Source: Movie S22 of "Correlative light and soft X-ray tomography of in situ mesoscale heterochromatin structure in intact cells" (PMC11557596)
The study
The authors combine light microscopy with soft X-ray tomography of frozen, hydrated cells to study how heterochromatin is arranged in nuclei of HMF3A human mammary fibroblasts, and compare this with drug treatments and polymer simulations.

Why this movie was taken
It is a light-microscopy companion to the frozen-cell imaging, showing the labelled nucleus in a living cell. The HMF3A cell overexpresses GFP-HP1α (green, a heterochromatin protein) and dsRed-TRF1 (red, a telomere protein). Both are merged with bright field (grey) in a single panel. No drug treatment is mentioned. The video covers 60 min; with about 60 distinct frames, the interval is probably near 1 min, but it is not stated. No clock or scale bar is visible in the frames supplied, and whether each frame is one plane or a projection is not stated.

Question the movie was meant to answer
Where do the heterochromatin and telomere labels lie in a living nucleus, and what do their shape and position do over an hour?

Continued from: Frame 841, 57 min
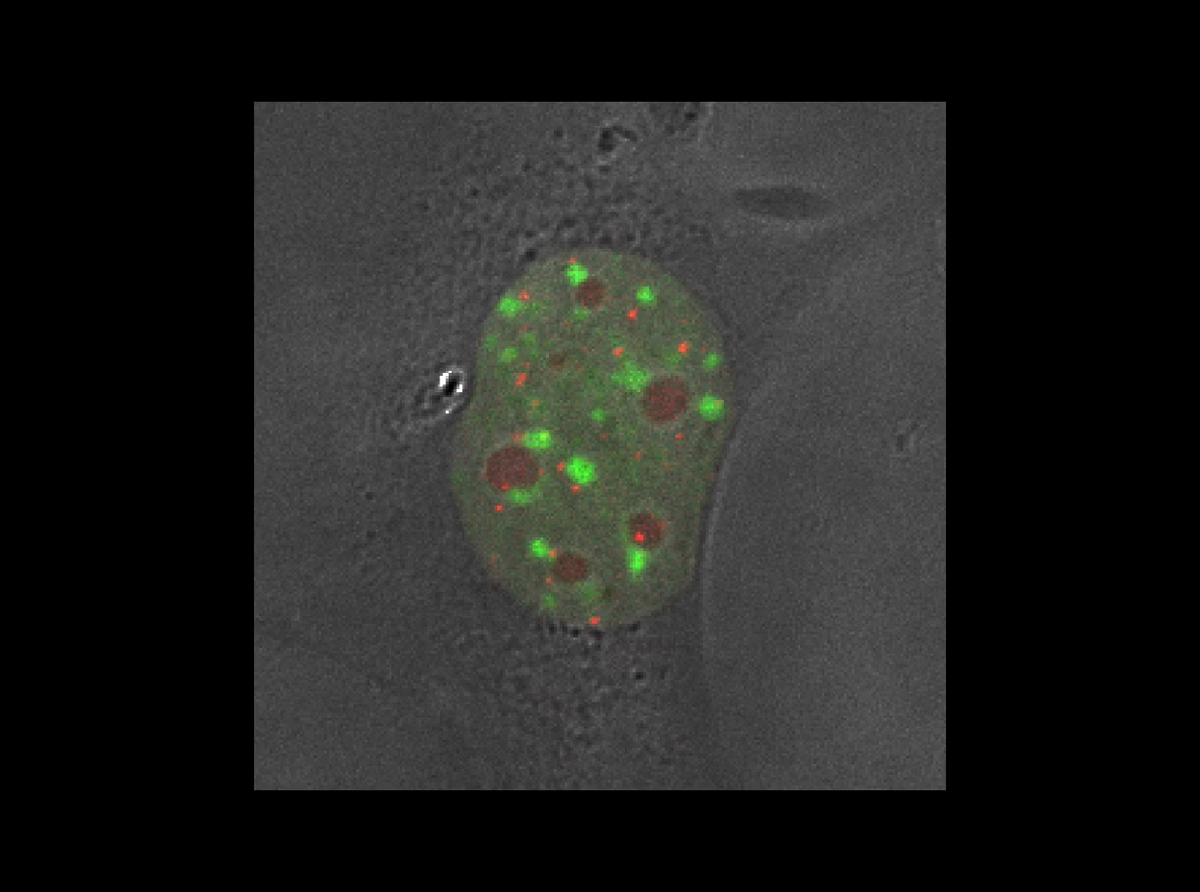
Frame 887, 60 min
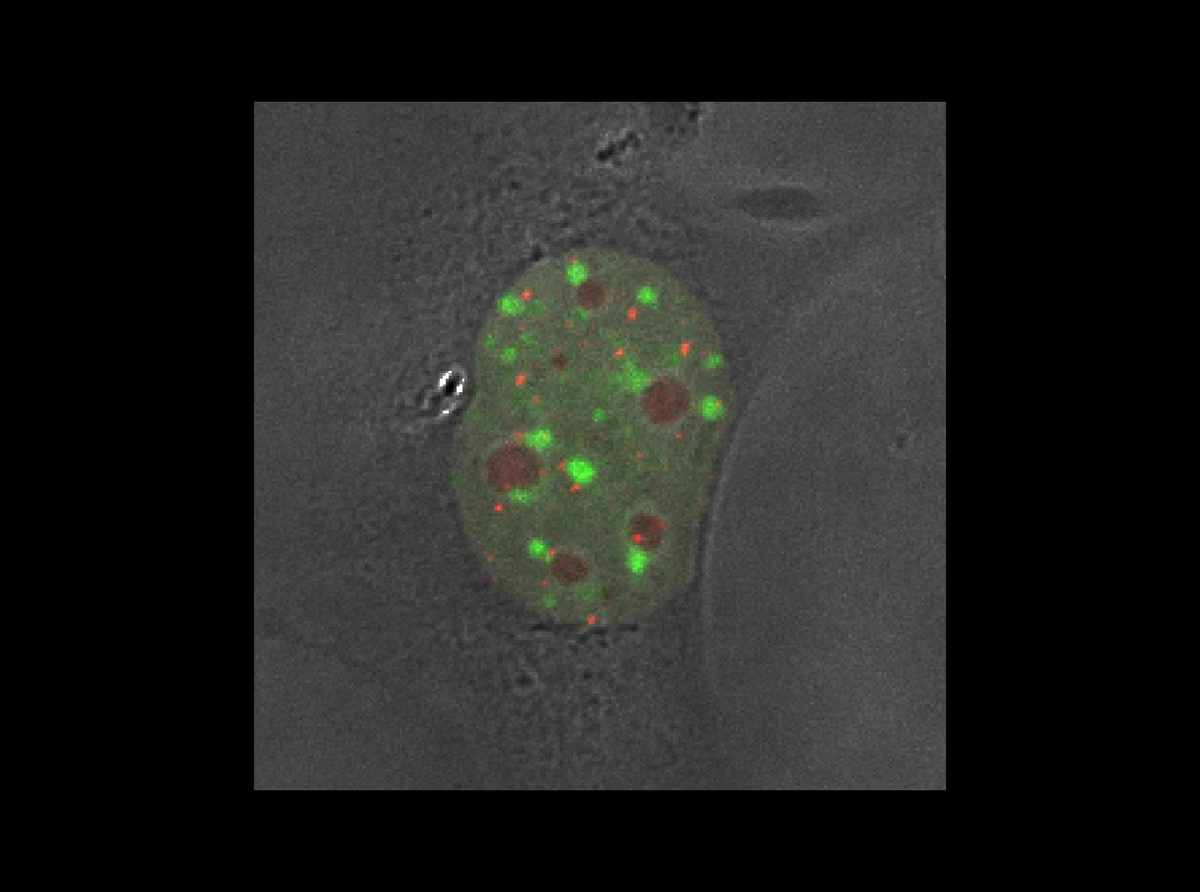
The nucleus ends the hour barely moving, with its heterochromatin and telomeres still carried as one connected body. HP1α domains and nucleoli shift by less than 1% of the nuclear width. A renewed clockwise turn of about a third of a degree is near measurement error but compatible with continued rocking under fluctuating cytoskeletal forces.

The telomere at the lower edge slips left slightly farther than the nearby nucleolus, still by less than its own width. The two upper-left telomeres remain optically merged. HP1α beside the right-hand nucleolus stays dim and ragged, about a third below its starting brightness; it has declined slowly since about 25 min without recovering, while domains on that nucleolus's far flank grew brighter, which a slow tilt or focus shift would explain.

Granules around both poles keep rearranging, so the cytoplasm remains active. Over the hour, the major HP1α domains keep their neighbours and nucleolar contacts, while most telomeres make only small local excursions and one travels nearly two punctum widths. The chromatin probably behaves as a cohesive, constrained network at this scale, although molecular exchange within each domain remains untested.

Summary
HP1α binds histone H3 methylated at lysine 9 and can bridge nucleosomes, while TRF1 marks telomeric repeats. In this interphase fibroblast, HP1α concentrates in about a dozen foci, many touching probable nucleoli, and TRF1 marks scattered small puncta. Over 60 min the nucleus drifts by roughly 4–5% of its width and rocks: about half a degree counterclockwise by 16 min, some 2.5 degrees clockwise to about 37 min, back one degree by 41 min, half a degree clockwise by 48 min, then back again by about 54 min. Actin or microtubule forces probably drive this, but neither is labelled. Major HP1α domains and nucleoli keep their neighbours throughout, while cytoplasmic granules rearrange freely.

The nucleus is not perfectly rigid. Across its width, the chromatin shortens by about 2% overall and unevenly: the two lower nucleoli end 6–7% closer, while the large left and right ones stay within 1%. Length barely changes. The envelope is indented beside the refractile body and flattened at lower right. The chromatin is therefore cohesive but slightly deformable. Most telomeres move with it, the upper-left converging pair being the main exception.

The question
The movie answers it largely for position. HP1α lies beside nucleoli, near the nuclear edge and in the interior, with several telomeres close by (0 min). These neighbourhoods persist at 16, 33, 49 and 60 min, with no convincing fusion, splitting or complete dispersal of major domains. Most apparent telomere displacement is shared nuclear motion; local motion is usually about a punctum width or less, but one upper-left telomere travels nearly two.

Shape is less certain. The central domain stays compact and equally bright, but the one beside the right-hand nucleolus loses about a third of its signal and becomes ragged. The paper's companion movie, a tilted three-dimensional view of what appears to be the same nucleus because its domains and telomeres match, shows no selective loss there, so tilt or focus is the better explanation. One cell and overexpressed markers limit the answer, and molecular exchange is untested.

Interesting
1. The nucleus is narrowed from both flanks. Its left edge is held back beside the refractile body as the chromatin drifts toward it (from about 33 min), while a cell border beside its lower right edge advances by about 8% of the nuclear width, mostly between 12 and 41 min. The lower nucleoli, nearest that border, approach each other most. Lateral confinement could be transmitting strain into chromatin. The shape change is fairly certain, its cause is not, and tilt could mimic part of it. Three-dimensional imaging with membrane, lamin and actin labels, then actin or LINC disruption, would test this.

2. Two upper-left telomeres start about three punctum widths apart, are still about two and a half apart at 33 min, almost touch at 49 min and share one spot from 53 to 60 min. The companion three-dimensional view shows the same pair closing at about 50 min from another angle, so this is more than a chance overlap in depth; the spots stay partly distinct there, and contact is unproven. Fast high-resolution three-dimensional tracking with distinct tags on each chromosome end would show whether they bind or merely sit close.

3. HP1α dims by about a third beside the right-hand nucleolus, and by about a quarter at the upper-left domain and at the cap on the left-hand nucleolus, while domains at the top and on the far right brighten by up to 16%. Such opposite changes suggest that a slow tilt is moving domains through a thin focal depth; the companion view, where the right-hand domain fades by only about 9%, within the range of the others, supports this. Local HP1α loss is therefore unlikely. Z-stacks with a histone reference, and photobleaching recovery at both domains, would settle it.

